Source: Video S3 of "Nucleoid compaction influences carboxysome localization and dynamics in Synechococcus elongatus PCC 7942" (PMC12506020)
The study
The authors image this rod-shaped cyanobacterium to ask how the compaction state of the nucleoid affects the positioning of carboxysomes (protein-based carbon-fixing compartments), and what the positioning proteins McdA (a ParA-type ATPase that binds nucleoid DNA) and McdB (its carboxysome-associated partner) do in different growth and stress states.

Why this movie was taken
By its caption and file number it shows exponential-phase cells, the reference for the other conditions; companion movies show stationary-phase and ciprofloxacin-treated cells. No label in the frames confirms the growth phase. Live cells on an agarose pad, widefield fluorescence. Three panels, apparently: left, mNeonGreen-McdA (yellow), expressed from its native locus; middle, carboxysomes labelled with RbcS-mTurquoise2 (cyan); right, merge. The nucleoid is not labelled. 21 frames; the interval is not printed (the paper's McdA kymographs cover 60 min). The white bar is unlabelled; scale bars in the paper's figures are 2 µm. Overall dimming may reflect photobleaching.

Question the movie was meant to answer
How is McdA distributed inside each cell, does that distribution change over time, and where are the carboxysomes meanwhile?

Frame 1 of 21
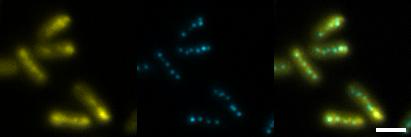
These rod-shaped cyanobacteria fix carbon in carboxysomes, protein shells packed with Rubisco and marked here by RbcS-mTurquoise2. Each cell must keep its carboxysomes apart so they neither clump nor pass unequally to daughters. From earlier work, ATP-bound McdA dimers coat the nucleoid, and McdB on each carboxysome binds them, stimulates ATP hydrolysis and releases them from the DNA. Because McdA rebinds slowly, each carboxysome sits in a locally depleted zone and moves toward more McdA, a Brownian ratchet that spreads the cargo along the nucleoid. The movie asks how McdA is distributed as this cycle runs, and whether carboxysomes follow it.

At the start, the carboxysomes are already dispersed: most cells in full view carry about four to six foci in a row along the long axis. McdA is far less even. In the close-up, one cell concentrates it near one pole and fades toward the other, although carboxysomes occupy both halves; its neighbour has a strong patch at one end and weaker ones along its length. McdA is therefore probably caught mid-redistribution, but one frame cannot separate a moving wave from a fixed polar bias, and a tilted cell's out-of-focus end would also look dimmer. The unlabelled nucleoid's extent can only be inferred.

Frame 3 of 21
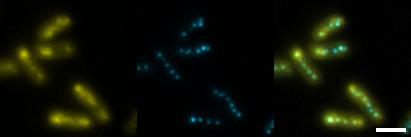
McdA is redistributing from pole to pole, which settles the earlier doubt: in at least two cells the bias is neither a fixed polar preference nor a tilted cell. In the close-up cell, whose row resolves into six carboxysomes, McdA leaves its bright pole, becomes nearly even along the length, then gathers in the opposite half. The middle of the upper three cells also reverses: McdA leaves the end with its brightest carboxysomes and gathers at the inner end. The uppermost cell loses its bias toward its carboxysome cluster and evens out. Gain opposite loss points to relocation of existing protein, probably through release from DNA at McdB-bearing carboxysomes, diffusion and rebinding where the nucleoid is less depleted.

Cells are not synchronised: the cell with a diagonal row just below builds McdA at a pole, while the lowest keeps its pattern almost unchanged. This argues against an illumination change and suggests each cell runs its own cycle.

Carboxysomes hold their order and most barely move, so the large McdA swing does not sweep the row toward a pole. One responds, however: in the six-carboxysome cell a merged pair separates, and its inner member moves about 0.2 µm (if the bar is 2 µm) toward the half McdA is filling. Earlier work also saw carboxysomes move toward an arriving McdA front (PMC6328274). Two reversals cannot yet establish a regular oscillation.

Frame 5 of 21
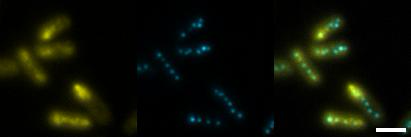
McdA is now polarising most strongly in the cell with six carboxysomes. It first withdraws from one half of this cell, then packs into the other until the far half is nearly empty. The filling half brightens as the other dims, so bleaching cannot explain the change. McdA released from DNA is probably rebinding where removal is slower.

The cell nearest the top also gathers McdA at one end, away from its cluster of carboxysomes. That fits faster McdB-driven removal where carboxysomes are crowded, but crowding alone would not explain reversals. Two neighbours do the opposite: their bright ends fade and McdA evens out, with one cell gaining at its far end. Polarised states are therefore transient, and each cell is in a different phase.

Carboxysomes in the emptied half stay in line. A few inner ones shift slightly toward McdA, but the outermost does not follow. Perhaps McdA relocates faster than these large cargos can respond.

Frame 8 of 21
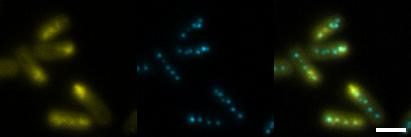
McdA completes the switch to one end in two more cells, which had it spread more evenly at frame 5. In the middle of the upper three cells, it drains from the inner half, evens out, then packs into the opposite pole, the end it favoured at frame 1, so this cell has made a full return. In the cell with the diagonal row just below, it leaves the upper half and concentrates in the lower. Most of each shift takes only about two frames, then the new state holds. The cell with six carboxysomes stays polarised throughout, while the uppermost cell's bright end loses some McdA but still leads. The lowest cell remains nearly even. McdA thus seems to alternate rapid relocation with pauses, on a different schedule in each cell.

One destination pole carries that cell's brightest carboxysomes, which weakens my earlier idea that crowding drives McdA away. The carboxysome signal there stays steady, so bleed-through cannot explain the gain. Perhaps an end that gains McdA outpaces local McdB-driven removal for a while.

Carboxysomes keep their order, and most shift only slightly. The exception is again in the six-carboxysome cell, where the fourth carboxysome from the McdA-rich end moves farther toward that end, closing on its inner neighbour and opening a gap behind it. McdA held at one end for several frames can therefore displace an inner carboxysome, by roughly 0.6 µm since frame 1 if the bar is 2 µm.

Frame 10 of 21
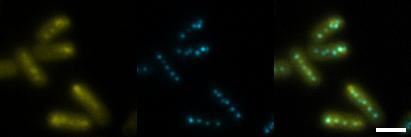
McdA is now leaving the ends it had packed into, so the polarised states are unwinding. In the cell with six carboxysomes, the crowded end dims while McdA fills the middle and then more of the emptied half, leaving only a mild bias. This progressive spread suggests that released McdA rebinds along the depleted nucleoid rather than jumping straight to the far pole. In the diagonal-row cell, McdA refills the upper half and becomes nearly even, so its polarised state was brief; my "new state holds" was too general.

The uppermost cell completes a reversal: McdA evens out, then favours the end holding the carboxysome cluster, where it began at frame 1. That further weakens crowding as a fixed repellent. The middle cell keeps its polarity, though dimmer, and the lowest stays near even.

Carboxysomes barely move in this interval. In the six-carboxysome cell, the displaced inner one stays close to its neighbour although McdA has begun to leave that end, so carboxysomes probably respond to McdA with a delay.

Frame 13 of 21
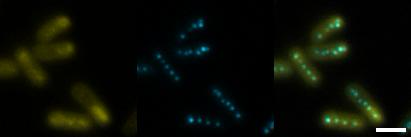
McdA completes another pole-to-pole reversal in the cell with six carboxysomes. The mild bias left at its upper end vanishes, McdA is nearly even one frame later, then it gathers in the lower half and packs toward that pole, leaving the upper half dim. The unwinding I described at frame 10 was therefore the start of a reversal, not a return to an even state. This end-to-end return supports an oscillation with longer holds and faster switches; in earlier work mNeonGreen-McdA oscillated with a period near 15 min in cells of 3.3 µm (PMC6328274). Clearance apparently spreads from the old pole, probably as McdB-released McdA rebinds farther along the nucleoid, though single molecules are not resolved.

The diagonal-row cell also swings, more weakly, toward its upper end, peaking at frames 11 to 12. The lowest cell briefly packs McdA at the end with its brightest carboxysome at frame 12 and is even again at frame 13. The uppermost cell keeps its bias, while the middle cell's bright end fades and its contrast softens.

Carboxysomes keep their order. In the six-carboxysome cell, the displaced inner carboxysome starts back toward the lower half as McdA arrives there, but the row does not slide toward the newly filled pole.

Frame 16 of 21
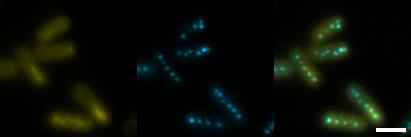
McdA swings again in the diagonal-row cell. The mild upper bias fades, McdA becomes nearly even along the length, then it gathers in the lower half as the upper end dims. Having favoured this end at frame 8 and the opposite one near frame 12, the cell has now made a full return trip, as the other three swinging cells already have. The six-carboxysome cell instead holds McdA in its lower half throughout, with slight dimming that may be bleaching. One cell switching while another holds again suggests each nucleoid runs its own McdB-driven release and rebinding cycle.

The uppermost cell loses its bias toward the carboxysome cluster and becomes almost even. The middle cell keeps only a small McdA patch at its pole, and the lowest barely changes.

Carboxysomes keep their order. In the six-carboxysome cell, the inner carboxysome that had moved up now moves back down toward the held McdA and nears its outer neighbour again. The end carboxysomes stay put, so a sustained bias adjusts spacing inside the row without sliding the whole row.

Diffuse signal in the RbcS channel rises between the carboxysomes in the six-carboxysome and lowest cells but not yet in the upper three. Its carboxysomes do not dim meanwhile, so rising autofluorescence is more likely than Rubisco leaving them.

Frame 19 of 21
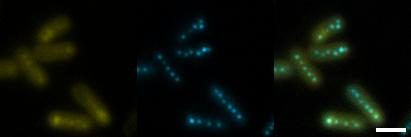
McdA packs again at one end of the lowest cell, as it did briefly at frame 12. It remains spread along the row through frame 18, then within one frame concentrates at the end carrying that cell's brightest carboxysome. The RbcS signal there stays steady, so bleed-through does not explain the gain. This cell therefore alternates long near-even phases with short polar packing, both times at the same end, and a large carboxysome signal again fails to exclude McdA.

The uppermost cell gradually gathers McdA at the end away from its carboxysome cluster, the end it favoured at frame 5. Having favoured the cluster end at frame 1 and again around frames 10 to 13, it has now reversed three times. In the diagonal-row cell, the lower bias persists to frame 18, then softens. The six-carboxysome cell keeps McdA in its lower half, but with less contrast, perhaps an early unwinding like that before its last reversal.

Carboxysomes keep their order and nearly their positions, even beside the newly filled pole. The diffuse RbcS-channel signal now begins to rise in the uppermost cell as well.

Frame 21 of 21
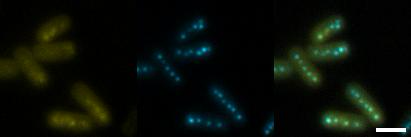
McdA leaves the pole it had just occupied in the lowest cell. The polar concentration weakens by frame 20 as McdA brightens along the row, and by frame 21 it is nearly even, with small patches. This polarised state was therefore another brief excursion, not a demonstrated reversal. Loss at the pole with gain along the row suggests release and rebinding on nearby nucleoid, not bleaching alone.

In the diagonal-row cell, the softening I noted at frame 19 was only a fluctuation: McdA favours the lower half again at frame 20 and stays there. The six-carboxysome cell keeps its lower bias but spreads McdA toward mid-cell; a second reversal is not seen. The uppermost cell holds its bias away from the cluster, and the middle cell's small polar patch fades.

Carboxysomes end in essentially the same order and spacing, while diffuse RbcS-channel signal rises in the middle cell too. Over the movie, McdA redistributes repeatedly and asynchronously. Its cargo stays distributed, probably held by local balances, with a few inner carboxysomes making short, delayed moves toward McdA and back.

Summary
*Synechococcus* spreads its carboxysomes along the nucleoid so that they neither clump nor segregate unequally. In the established model, McdB on carboxysomes releases McdA from DNA, and slow rebinding leaves local gradients that move the cargo. Here McdA repeatedly relocated within cells, probably by this release and rebinding. Full returns took about 7 to 12 frames. The interval is not printed; if the movie spans the paper's 60 min, frames are about 3 min apart and a return takes about 20 to 35 min, slower than the 15 min per 3.3 µm reported before (PMC6328274). The interval may therefore be shorter, or these cells slower.

The six-carboxysome cell favoured its lower end at frame 1, its upper end by frame 5 and its lower end again from frame 13. The uppermost cell alternated: cluster end (1), opposite end (5), cluster end (10 to 13), near even (16), opposite end (21). The middle cell went from its outer pole (1) to its inner end (3) and back (8), then faded. The diagonal-row cell went from upper (3) to lower (8) to upper (12) to lower (16). The lowest cell stayed nearly even for long periods, with brief packing at the same end at frames 12 and 19. Carboxysomes kept their order; most moved little, but some inner ones shifted toward McdA and back.

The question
McdA is spread along each cell but often concentrated toward one end, and that bias changes over time. Four of five cells make at least one full return (frames 1, 5 and 13 in the six-carboxysome cell; 1, 3 and 8 in the middle one). Carboxysomes remain distributed in rows and are not swept along, but they are not indifferent. In the six-carboxysome cell one inner carboxysome moved about 0.6 µm toward the McdA-rich end by frame 8 (if the bar is 2 µm), then partly returned after McdA reversed, lagging the bias by two to three frames. Smaller shifts of the same sign occur in the middle and diagonal-row cells. This agrees with earlier reports that carboxysomes move toward McdA fronts, over shorter distances and longer times than the McdA wave (PMC6328274).

The movie answers the distribution question clearly and the dynamics partly. Oscillation is supported, but few cycles, unequal holds and the unprinted interval prevent a reliable period. It cannot show why most carboxysomes stay put, whether McdA follows the unlabelled nucleoid, or what compaction does.

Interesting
First, neighbouring cells are out of phase, and the lowest stays nearly even for long periods. Each cell probably runs its own cycle, perhaps set by its length, McdA:McdB ratio or nucleoid arrangement. I am confident of the asynchrony, not its cause. Longer tracking of many cells with labelled DNA and McdB would test this.

Second, the middle and lowest cells keep their brightest carboxysome signal near one end. This could mean a larger carboxysome, an unresolved cluster or older cargo retained there. The asymmetry is clear; its meaning is a guess. Super-resolution or electron microscopy with lineage tracking could separate these.

Third, diffuse signal in the RbcS channel rises late, one cell at a time: the cell at the edge first (about frame 14), the six-carboxysome and lowest cells near frame 16, the upper cells later. A change in illumination would raise all cells together, and carboxysomes do not dim as it rises, so loss of RbcS from them is not supported. The companion movie of exponential carboxysomes shows a similar cell-by-cell rise, while the stationary one does not. Light-induced change in pigment autofluorescence is my guess. The late weakening of McdA contrast need not share this cause: the middle cell lost its contrast before its diffuse signal rose. Bleaching over a steady background, seen as an emptied half that stays at a constant level, explains at least part of it. Unlabelled cells and varied exposure would test both.

